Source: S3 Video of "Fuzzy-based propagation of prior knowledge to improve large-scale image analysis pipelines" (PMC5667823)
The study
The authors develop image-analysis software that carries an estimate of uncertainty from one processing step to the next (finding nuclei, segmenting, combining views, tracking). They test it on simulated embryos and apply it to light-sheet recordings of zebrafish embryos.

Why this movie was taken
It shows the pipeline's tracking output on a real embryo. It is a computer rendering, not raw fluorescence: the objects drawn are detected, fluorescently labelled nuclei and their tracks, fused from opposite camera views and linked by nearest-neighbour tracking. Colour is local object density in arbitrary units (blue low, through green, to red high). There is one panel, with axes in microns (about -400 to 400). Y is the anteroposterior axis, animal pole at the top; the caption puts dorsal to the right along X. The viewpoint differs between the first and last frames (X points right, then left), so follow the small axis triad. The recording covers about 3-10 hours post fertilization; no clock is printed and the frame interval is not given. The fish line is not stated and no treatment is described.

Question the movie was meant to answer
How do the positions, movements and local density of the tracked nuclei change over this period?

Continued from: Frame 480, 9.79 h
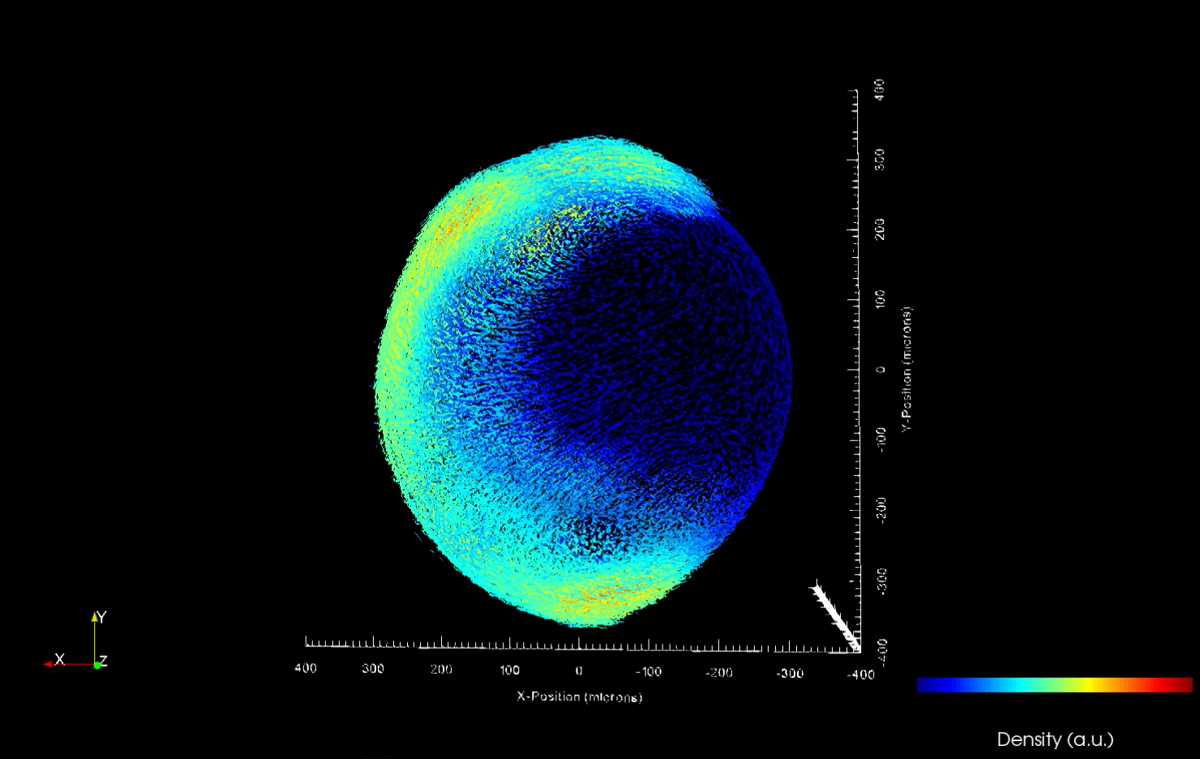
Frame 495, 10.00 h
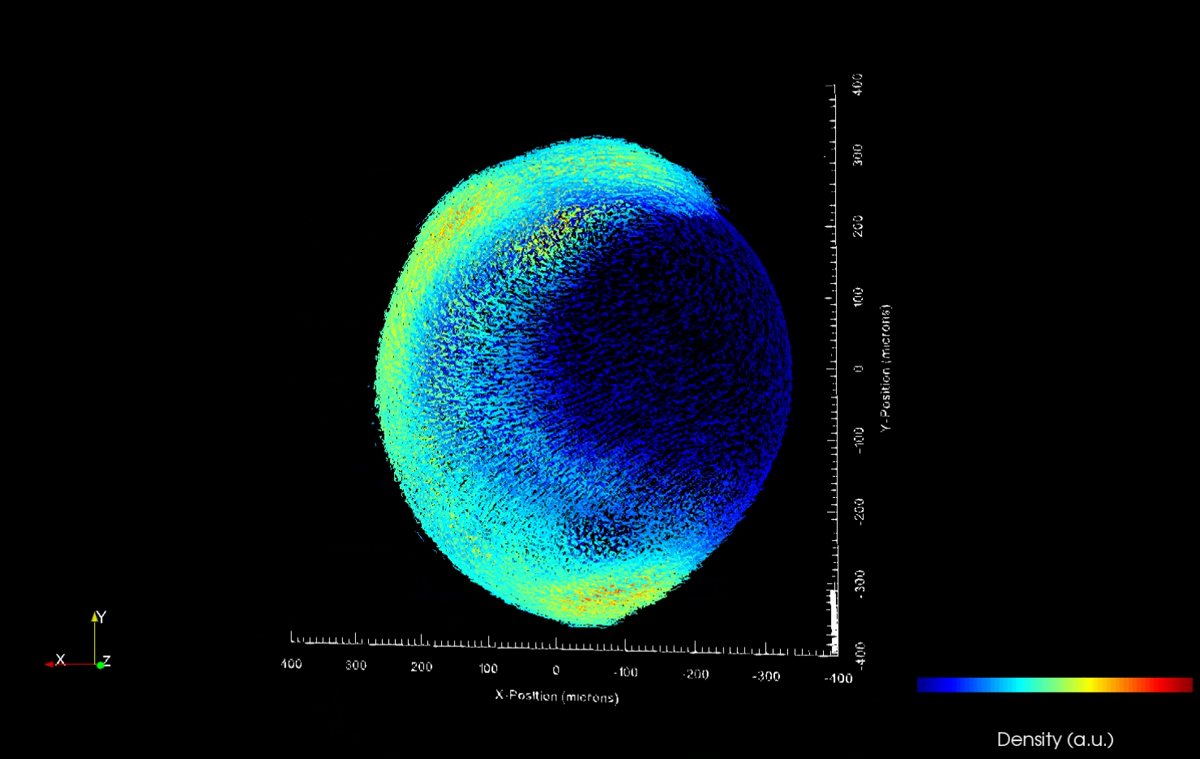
The embryo holds its tailbud-stage arrangement over these last 13 minutes, with the axis wrapped around the yolk between a dense head end and a dense tailbud. Its ends stay near 425 µm above and below mid-height, so it shows no measurable elongation, and tailbud density no longer climbs. The small shifts in the sparse ventral boundary are no larger than the turning view and see-through tissue could produce. At most, convergence and extension are now too gradual to read from the outline over so short an interval.

The ventral territory remains thinly populated, with a step where the head's thicker tissue meets it. This probably reflects the dorsal gathering of cells and a thin cover left over the yolk, thin enough that both walls are seen at once. The sparse patch beside the tailbud and the speckled patch beside the head both persist, so neither is a passing tracking error. The first still appears to be a window through thin tissue, and the second probably belongs to the near side of the head. No somites are distinguishable, so early somitogenesis, suggested earlier, remains unconfirmed.

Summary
A zebrafish embryo builds its axis by spreading a blastoderm over the yolk while redirecting cells dorsally. At 3.00 h, nuclei form a uniformly sparse animal cap. By 3.88 h, the margin begins descending as density rises slightly, probably through division. Sustained epiboly carries it past the equator by 4.76 h. Between about 5.3 and 6.0 h, descent slows while density rises above the margin, suggesting germ-ring formation.

Epiboly then resumes as one flank, near the nominal dorsal direction, becomes a dense band. The band climbs to about 300 µm above mid-height by 7.39 h and reaches the animal pole region by about 7.8 h, while the edge of the sparse ventral territory retreats toward the axis. By 8.91 h, the vegetal opening is essentially gone from view, a blunt tailbud projects, and the embryo has lengthened by about 60 µm since 8.27 h. It gains about 35 µm more by 9.79 h; little changes afterward. From other work, enveloping-layer expansion, yolk-cell pulling, radial intercalation, internalisation and mediolateral intercalation drive these movements, but none is directly resolved here.

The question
The movie answers this partly. Position is clearest: nuclei spread from an animal cap (3.00 h) past the equator (4.76 h) to near-complete yolk coverage (8.91 h). Density also changes clearly, from uniformly low to a dorsal band (7.39 h), then dense head and tailbud ends beside a sparse ventral territory (8.91 and 10.00 h). Movement is less certain. Tracks shift from animal–vegetal (4.76 h) to oblique (7.39 h) to largely circumferential (8.91 h), and at fixed positions around the embryo the sparse ventral boundary moves dorsalward at nearly 3 µm/min between 7.4 and 8.9 h. Together these support epiboly followed by convergence, but streaks alone do not show direction. The turning view, see-through thin regions, unresolved layers, missed detections and arbitrary density units prevent measuring cell flow, division or internalisation.

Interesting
1. The margin advances unevenly. One side leads at 4.76 h, the margin levels by 5.64 h, the dorsal flank leads by 6.51 h, and the lateral-to-ventrolateral side catches up by 7.39 h. The differences remain when the view's rotation is removed. Regional differences in yolk pulling or tissue resistance, or a slight roll of the embryo, could cause this. Confidence is moderate; fixed-view margin tracking with yolk actomyosin imaging and local laser cuts would test it.

2. A sparse patch beside the forming tailbud persists from about 8.7 h to the end, but it slides across the near-side nuclei at about the pace of the far wall. It is probably a window through thin tissue, although a near-side gap moving ventrally is possible. I am fairly confident in the patch and its motion, less so in its cause. Rendering each half of the embryo separately, then photoconverting cells around the patch, would separate these.

3. The density peak shifts from the dorsal margin to the head region between about 7.6 and 7.9 h, and the tailbud becomes denser until about 9.7 h. Thickening, tighter packing or layer overlap could explain it. The timing is fairly secure, the mechanism uncertain; membrane imaging and layer-specific reporters, with division counts, would distinguish them.

